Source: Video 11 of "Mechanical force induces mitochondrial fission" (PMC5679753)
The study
The authors ask how mitochondria in cultured human cells respond to mechanical force, using moving intracellular bacteria, pressure from an atomic force microscope (AFM) and growth on uneven surfaces.

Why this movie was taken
To view the endoplasmic reticulum (ER) and mitochondria together during AFM stimulation. U2OS KERMIT cells stably express mtBFP (mitochondrial matrix, green) and Sec61β-GFP (ER, shown in red) and received scrambled (control) siRNA. Three examples are shown, so the clock should restart with each. Left: merged view with a white box; right: the boxed area enlarged in inverted grey, ER above and mtBFP below (dark = signal). The printed clock is in seconds; at 0 s a round tip (sphere 2 µm across) approaches the cell with force set at 15 nN, at the red ring. A green ring ("Force release") marks the time and place of tip retraction. Blue and yellow arrowheads are the authors' marks on mitochondria. The scale bar length is not stated for this movie.

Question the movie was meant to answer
What, if anything, happens to the ER and the mitochondria at and around the tip position during force application and after release?

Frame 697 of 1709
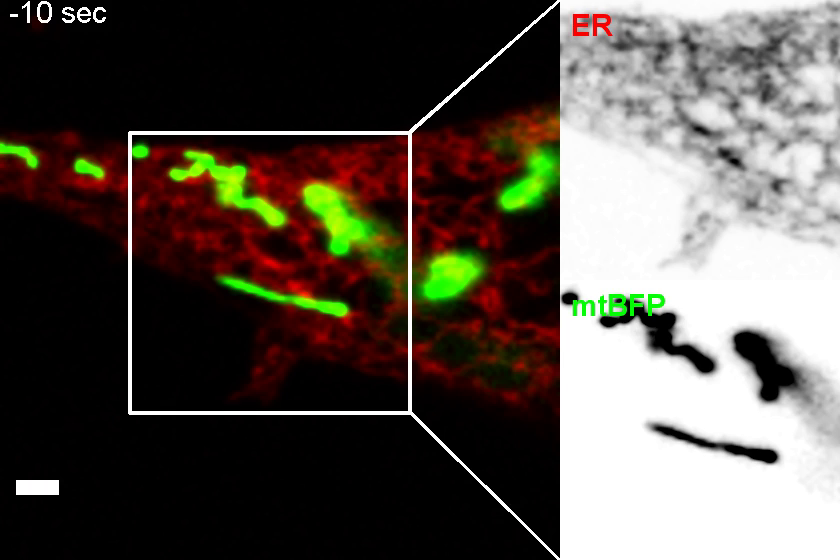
This U2OS cell carries two organelle networks that work in close contact. The ER is a continuous membrane system of tubules and sheets, marked here by Sec61β-GFP. The mitochondria, whose matrix is filled with mtBFP, are separate bodies that fuse, divide and move along microtubules. In other work, ER tubules cross mitochondria where they narrow, and Drp1, held by receptors such as Mff, then completes division. Scrambled siRNA should leave that machinery intact. The AFM tip will press on the cell from above, testing whether local force merely displaces these organelles or makes mitochondria constrict and divide.

At −10 s the cell is unstimulated, so this is the baseline. The ER fills the tapering arm as a fine mesh and enters a small side projection that holds no mitochondria. Along the lower edge lies one slender, unbranched mitochondrion, still continuous but with a slight narrowing partway along and a denser ER patch close by. That could be an ER crossing, though overlap at this resolution does not prove contact. A kinked, lumpy mitochondrion, or several touching, lies near the upper edge. Toward the thicker part of the cell, mitochondria look swollen or clumped, but out-of-focus haze there suggests some of that bulk is depth. Short separate mitochondria are already present, so fragments alone will not show a response to force.

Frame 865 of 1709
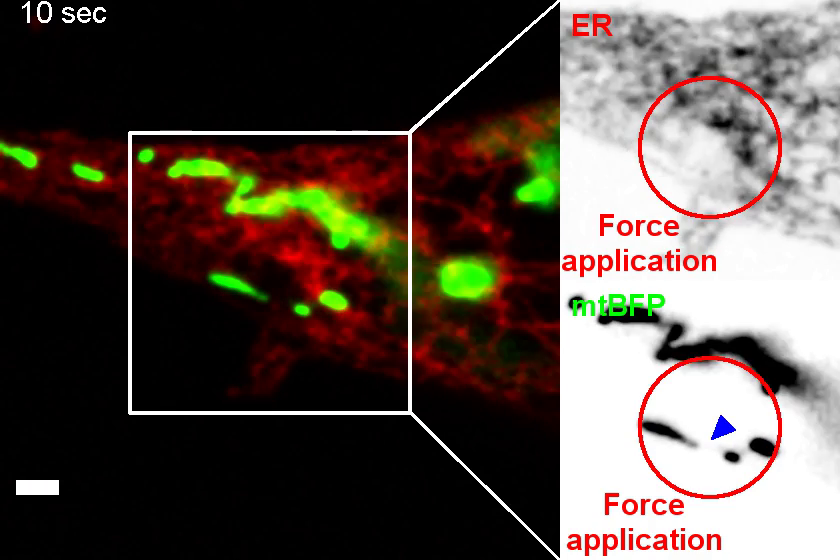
The slender mitochondrion responds almost at once: in the first frame with the tip on the cell (0 s), its matrix is already split into a tapered piece, a small bead and a rounded piece, all inside the contact ring. Its outer ends have barely moved, so the organelle was not simply pushed aside. The tip has probably squeezed matrix out of the middle, with the fine tail toward the gap suggesting a stretched, thinned region. Complete division usually takes longer, and mtBFP marks only matrix, so an empty membrane bridge or a segment pressed out of focus remains possible.

The ER yields too, thinning under much of the contact and gathering along the inner side, toward the cell body. It appears displaced rather than wrapped around the gap. Both changes persist at 10 s.

Just outside the ring, the kinked mitochondrion changes shape and meets its thicker neighbour; this could be fusion or mere overlap.

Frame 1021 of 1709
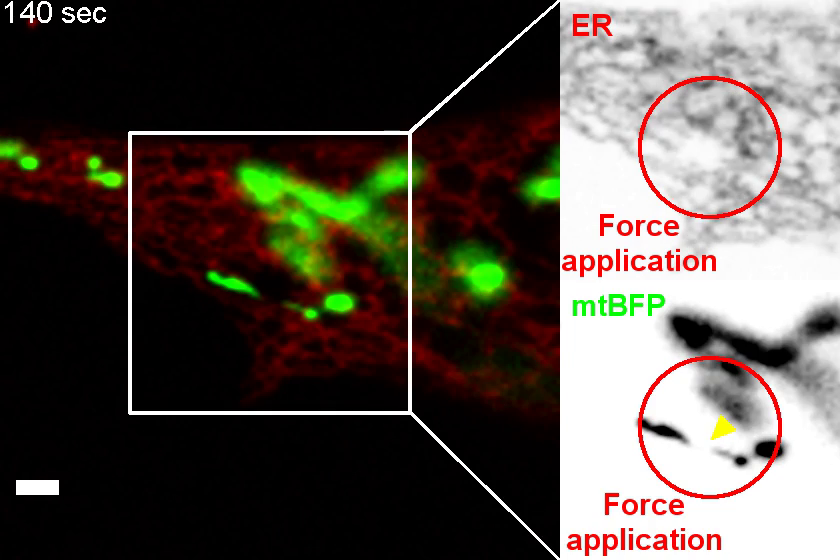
While the tip stays on, the slender mitochondrion keeps its broken form, its tapered piece, bead and rounded piece staying nearly in place without rejoining. From about 70 s a barely detectable thread of matrix runs from the bead across the gap toward the tapered end. It persists to about 130 s and no longer spans the gap at 140 s, when the authors' arrowhead changes. The middle was therefore probably drawn into a narrow, almost emptied tube at contact, and the last link may be cut only now, after more than two minutes of force. Matrix signal alone cannot prove membrane scission.

The ER stays displaced. Its signal drops across the whole arm at 60 s as the mesh sharpens and the mitochondria turn hazy, so a lower focal plane is likelier than a loss of ER. Relative to its surroundings, the area beneath the tip remains sparse and the inner patch remains dense. Fine tubules cross the outer parts of the contact, so the network stays connected without refilling the spot being pressed.

The kinked mitochondrion and its neighbour have parted by 20 s, making overlap or brief contact likelier than lasting fusion; they meet again by 130 to 140 s. Hazy mitochondrial matrix also enters the ring, probably at another depth, so the force does not exclude mitochondria.

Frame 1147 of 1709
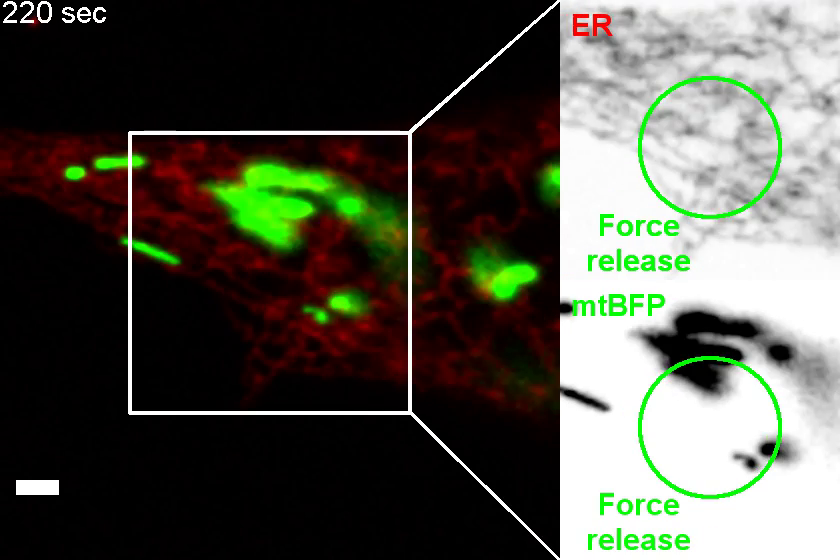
The slender mitochondrion now behaves as two organelles. Its tapered piece leaves along the cell edge, away from the cell body: it starts to shift at 150 s, just after the last faint matrix link across the gap was lost, has almost left the contact at 180 s, while force is still on, and lies well outside as a straight rod at 220 s, after release. The bead and rounded piece stay behind. Separation on this scale with no matrix drawn out between them makes an intact bridge much less likely; division is probably complete. A recoiling stretched neck could start such a departure, but travel sustained for about a minute suggests motor-driven transport along microtubules. The bead's thread shortens to a small hook, as if the stretched tail were retracting, and in the sharp view at 210 s it looks like a second small bead.

The ER stays sparse beneath the tip, with its dense patch along the inner side, for as long as the force lasts. After release, first marked at 200 s, it begins to refill: by 220 s tubules cross part of the formerly sparse area and the dense patch has faded. The timing ties the clearing to the tip itself.

The larger mitochondria regroup into a layered cluster. Their matrix sharpens while the rounded piece gains haze, so they probably changed depth rather than all following one focus shift.

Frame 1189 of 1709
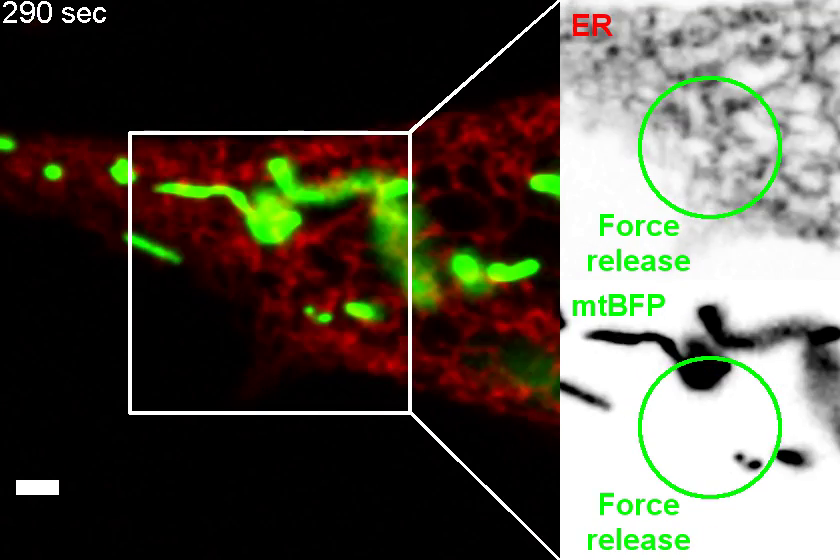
The divided mitochondrion does not rejoin once the force is gone, which argues that division, not reversible squeezing, produced the break. The tapered piece stays parked as a rod along the cell edge, so its journey has ended, and the rounded piece, now a clear oval, lies farther from the bead. The hook beside the bead again resolves as a second small bead in the sharp view at 290 s, so the old tail may have pinched into a separate fragment rather than simply retracting.

Near the upper edge, the clustered mitochondria stay dynamic. By 250 s one has sent out a slender tubule toward the tip of the arm, which lengthens by 290 s while its body stays bulbous; kinesin-driven pulling along microtubules probably does this.

The ER keeps refilling the former contact: relative to its surroundings, the pressed spot rises from about 0.6 at 220 s to about 0.8 by 250 to 270 s. Release therefore lets the network grow or slide back over roughly a minute, more slowly than simple elastic rebound. The sudden coarser, stronger signal at 280 s occurs cell-wide as the thin side projection blurs, so a higher focal plane is likelier than new ER growth. That shift may also sharpen the fragments.

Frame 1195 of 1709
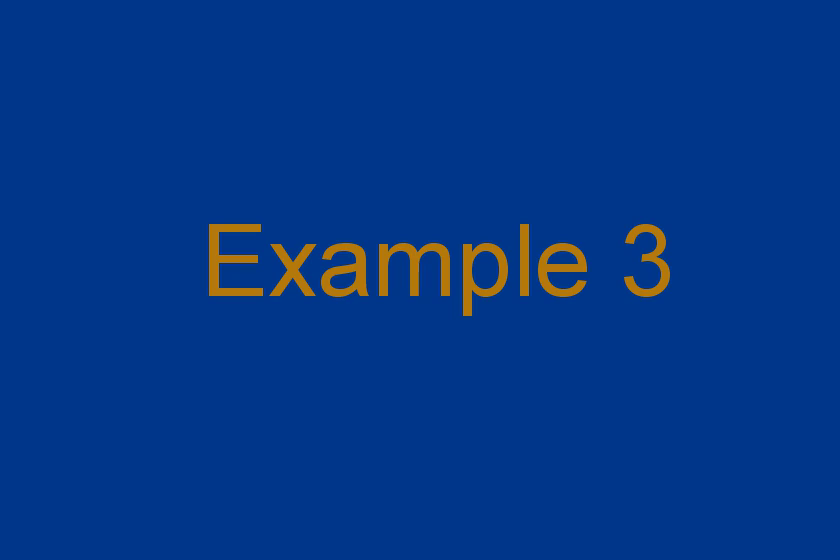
No cell is in view now: a title card for Example 3 ends the second recording, so nothing here adds to the biology. The last state seen, at 290 s, was a mitochondrion still in separate pieces and an ER mesh continuous across the former contact. Observation after release lasted only a minute or two, so later refusion of the pieces cannot be ruled out.

The next example should be a fresh test in control siRNA cells, with the division machinery presumably intact and the clock restarted. If force itself triggers division, a mitochondrion under the tip should be continuous beforehand, narrow or split after 0 s, and then yield pieces that move independently. Mitochondria away from the tip matter as much, because they divide spontaneously too. For the ER, the question is whether tubules again clear from the contact and return, or instead lie across the constriction.

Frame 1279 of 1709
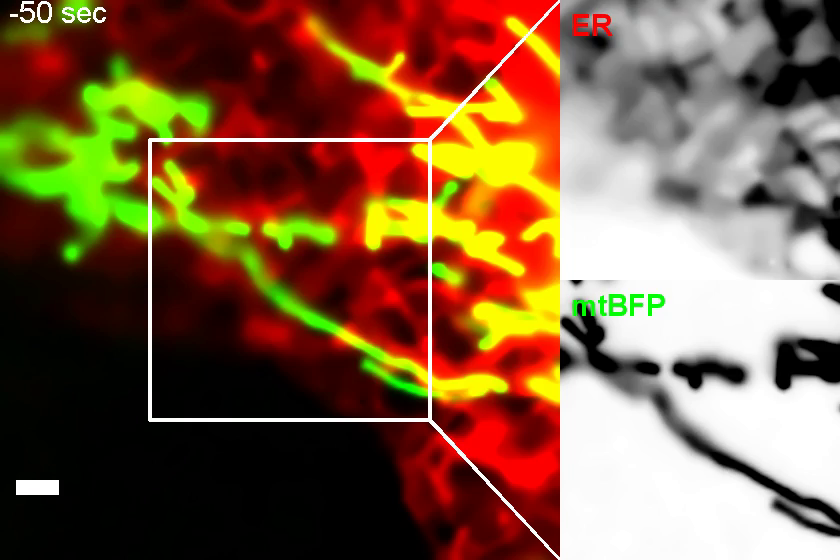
This is a different control cell, still 50 s before the tip arrives, so its mitochondria show their unforced state. One long mitochondrion follows the cell margin as a smooth, continuous tubule, probably laid along microtubules, and a shorter one runs beside its inner end. The long tubule has no clear constriction, but its matrix signal fades at the outer end; the tubule may thin there, leave focus or end beneath another mitochondrion. A break at that spot would therefore be weak evidence for force. A row of short pieces nearby and a branched cluster farther out show that separate and connected mitochondria coexist before contact.

The ER forms a dense mesh toward the cell body and becomes sparse at the margin, probably because the cell thins. One ER patch overlaps the long tubule and another lies between it and the edge, but neither coincides with a visible narrowing. The remaining baseline will show how much these networks rearrange on their own.

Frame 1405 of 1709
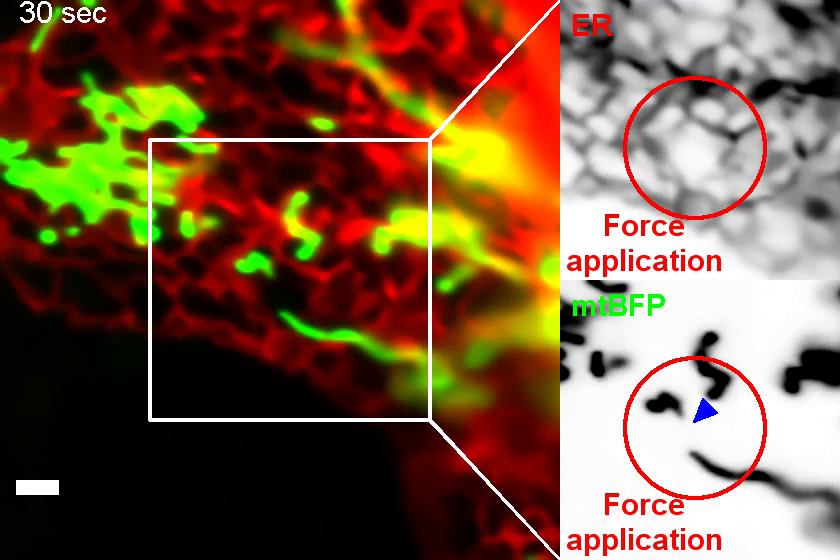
The long mitochondrion breaks within the contact in the first frame with the tip on: at 0 s a short outer piece is already separated from the long inner one, with no matrix visible between them. At −10 s this curved stretch was continuous, so the matrix broke within 10 s of contact, and the break is distinct from the faded outer end I worried about, which had become a clear free tip by −20 s. Both flanks kept their places, so the middle was emptied rather than pushed aside. By 30 s the inner piece tapers toward the gap and the outer one has a faint tail, suggesting the tubule was drawn thin. So fast a break is probably mechanical; Drp1 may still have to cut an empty membrane bridge that the matrix marker cannot show.

Nearby, a branched rod turns and kinks into the ring from 10 s, while a mitochondrion just outside has shortened or broken by 30 s, so remodelling is not confined to the contact.

The ER opens beneath the tip at once. At −10 s it covered this spot as densely as its surroundings; at 0 s its signal there has fallen to about a third of that around it, before focus drops at 10 s, and it stays low while a connected mesh rings the opening. Local clearing or indentation by the tip is therefore likely.

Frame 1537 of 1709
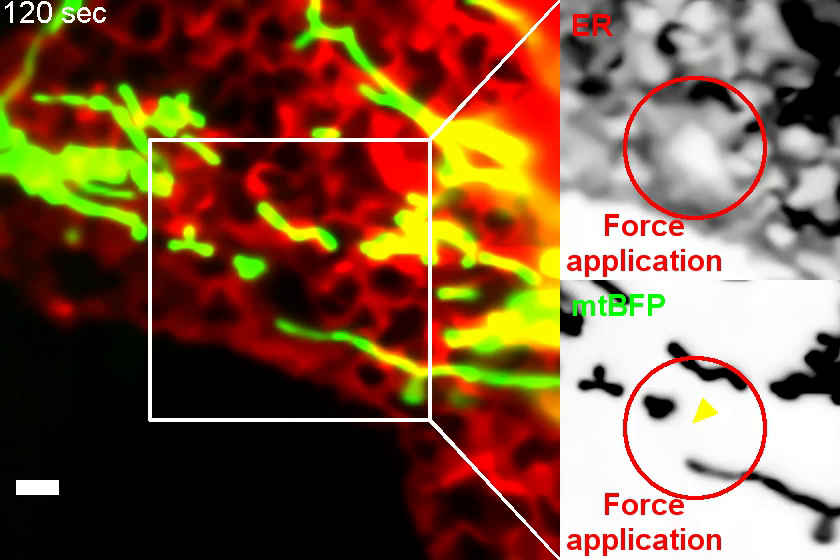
The divided mitochondrion stays divided and its ends resolve under sustained force. The outer piece rounds up, and the faint tail still facing the gap at 110 s is gone by 120 s, when the authors' arrowhead changes. A stretched neck probably retracted after a last thin link was cut, so full division may have come about two minutes after the matrix break; matrix signal alone cannot show this. The inner piece keeps its place, its tip hazing at 100 s, perhaps because the tip presses it below focus.

The ER opening beneath the tip persists to 120 s, its signal only about a fifth of that around it, even as focus seems to rise and mitochondria toward the cell body sharpen. A focus change alone would not spare one spot, so sustained clearing or indentation remains the best reading. The dense ER nearby lies by another mitochondrion, not across the gap.

Neighbouring mitochondria keep remodelling. At 60 s a tubule at the edge of the contact reaches the inner cluster; by 80 s it is free of the cluster and forms one zigzag body with the short rod beside it, which then holds together. End-to-end fusion is likely, though overlap is possible. A curved fragment beyond the contact becomes three-armed between 80 and 90 s.

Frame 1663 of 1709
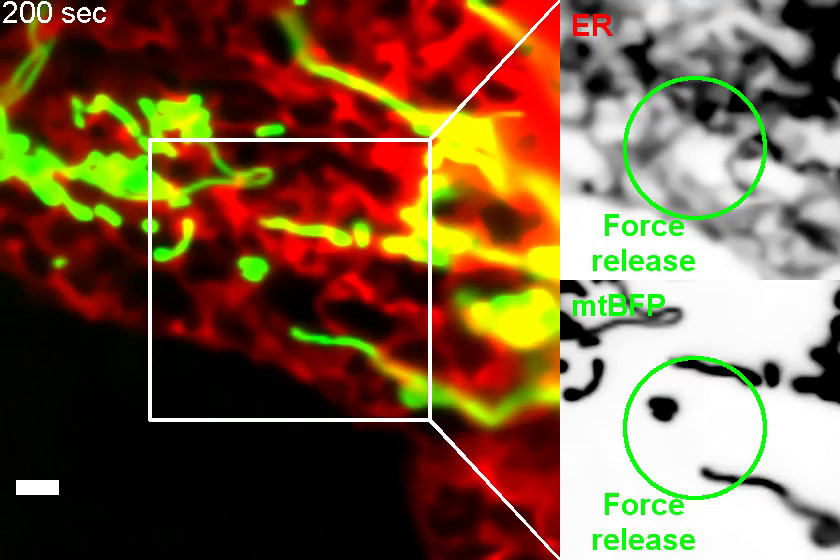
The break outlasts the force. When the tip lifts, first marked at 180 s, and through 200 s, the inner and outer pieces still lie apart with no matrix between them, as expected of division rather than reversible squeezing. The outer piece stays put and compact, while the inner piece's hazy tip becomes crisp, perhaps rising as the tip lifts, although focus also changes elsewhere.

Just outside the contact, the inner cluster probably sheds a small mitochondrion: its end stretches toward the neighbouring rod at 140 to 150 s, and by 160 s a separate oval sits there. The rod had kept its length, making it an unlikely source. The rod then slides toward the oval, almost meeting it. Farther out, the three-armed mitochondrion becomes a curved one and a loop-ended tubule extends, so remodelling again extends beyond the tip.

The ER keeps its opening through the last frames of force and does not refill in the first 20 s after release, although the mesh around it is reorganised. Indentation alone should have relieved promptly. Because ER filled this spot before contact, true displacement with slow refilling is likelier than a naturally sparse region.

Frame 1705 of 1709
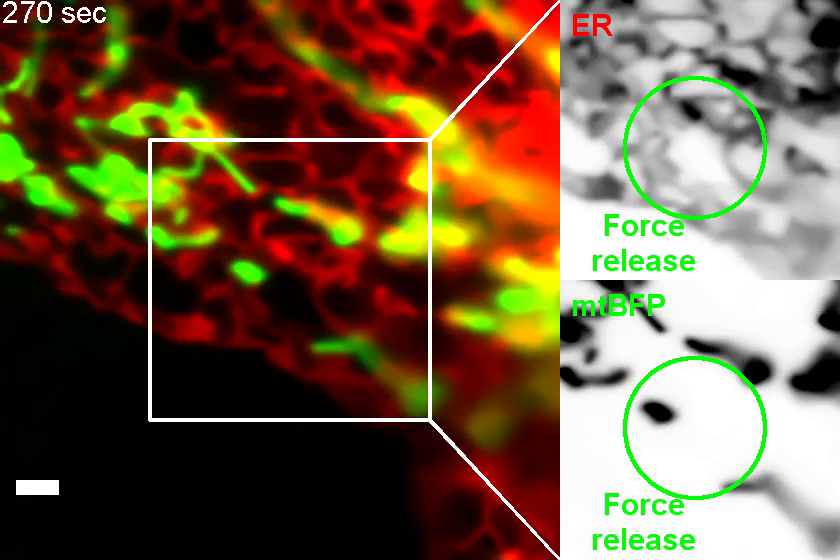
The two pieces of the forced mitochondrion remain apart to 270 s, while nearby mitochondria still join and reshape, so the failure to rejoin is not a general arrest of dynamics. The outer piece stays compact, becoming a smooth oval. The inner piece shows a clear matrix gap behind its tip at 230 and 240 s, but by 250 s the two ends meet again as one kinked body. This may be a reversible matrix constriction, or a division followed by contact or refusion; it is not a lasting second break.

Just outside the contact, the rod reaches the oval probably shed earlier by the cluster, and by 240 s they form one hooked, bulbous-ended body that stays together. Fusion is likely, though matrix mixing cannot be tested. The loop-ended tubule shoots out as a thin straight thread by 230 s, then bends and shortens, as expected of brief motor pulling; in other work kinesin-1 (KIF5B) rapidly extends and retracts such tubules (PMC7478960).

The ER still has its opening 90 s after release, with signal there about a fifth of that around it. Similar polygons appear elsewhere in the thin margin as focus sharpens, so the opening is normal in shape, but this spot was filled before contact. Slow refilling is the simplest reading, and permanent damage is not shown.

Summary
Mitochondria divide, fuse and move along microtubules within an ER mesh that itself remodels; known division machinery includes ER tubules and Drp1. My notes cover two control cells, Examples 2 and 3; Example 1 gives a third that agrees.

In Example 2, a slender mitochondrion, continuous at −10 s, had a split matrix at 0 s. A barely detectable thread spanned the gap from about 70 to 130 s and was gone by 140 s; the tapered piece left from 150 s, before release at 200 s, and the pieces were still apart at 290 s. In Example 3, a long mitochondrion, continuous at −10 s, was broken at 0 s. The outer piece's faint tail disappeared between 110 and 120 s; release came at 180 s and the pieces stayed apart to 270 s. In Example 1, a mitochondrion thinned into beads at 0 s and its last thread was lost by 200 s, before release at 240 s.

ER signal beneath the tip fell at 0 s in all three cells and stayed low during force. It returned within about a minute of release in Example 1 and more partially in Example 2, but had not returned 90 s after release in Example 3. Neighbouring mitochondria kept remodelling, with two probable fusions in Example 3.

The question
Largely answered. A continuous mitochondrion thinned or lost its matrix inside the contact within 10 s of force (697–865, 1279–1405), parted under force and did not visibly rejoin (1189, 1705). Independent movement in Example 2 (1147) makes true division probable. Force as the trigger is well supported by timing and place, but there is no sham contact and mitochondria elsewhere also remodel. The matrix marker cannot show membrane scission.

The ER is cleared or indented beneath the tip but stays connected around it, and it refills slowly or not at all in the time watched. Focus changes occur, but clearing at the same place and moment in three cells is hard to explain by focus. No ER tubule was resolved wrapping a gap, which at this resolution does not exclude one.

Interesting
1. Matrix separation probably precedes membrane scission. The last matrix link or tail was lost 120 to 200 s after contact, long after the first thinning. In a companion recording of a control cell with an outer-membrane marker, outer membrane spanned the matrix-poor gap until 40 s and was gone at 50 s; in one companion Drp1-depleted example the mitochondrion stayed whole under force. Elsewhere, pulling force also separates outer membrane from matrix (PMC10998583). Moderate to high confidence; image outer membrane, Drp1 and matrix together at higher speed.

2. Force may bypass the usual ER-marked site. The ER was sparse where the mitochondria parted, whereas motor-pulled mitochondria in other work mostly divide where ER crosses (PMC10998583). Yet in Example 2 a slight narrowing beside dense ER existed at −10 s near the later break. Low confidence; target marked and unmarked sites using super-resolution and an ER–mitochondria contact reporter.

3. Daughter pieces have different fates. One piece in Example 2 travelled away while the others stayed; in Example 3 the outer piece rounded up and did not rejoin while neighbours probably fused. Unequal motor attachment or membrane potential could explain this. Low to moderate confidence; test with a potential dye, photoactivatable matrix marker and microtubule disruption.

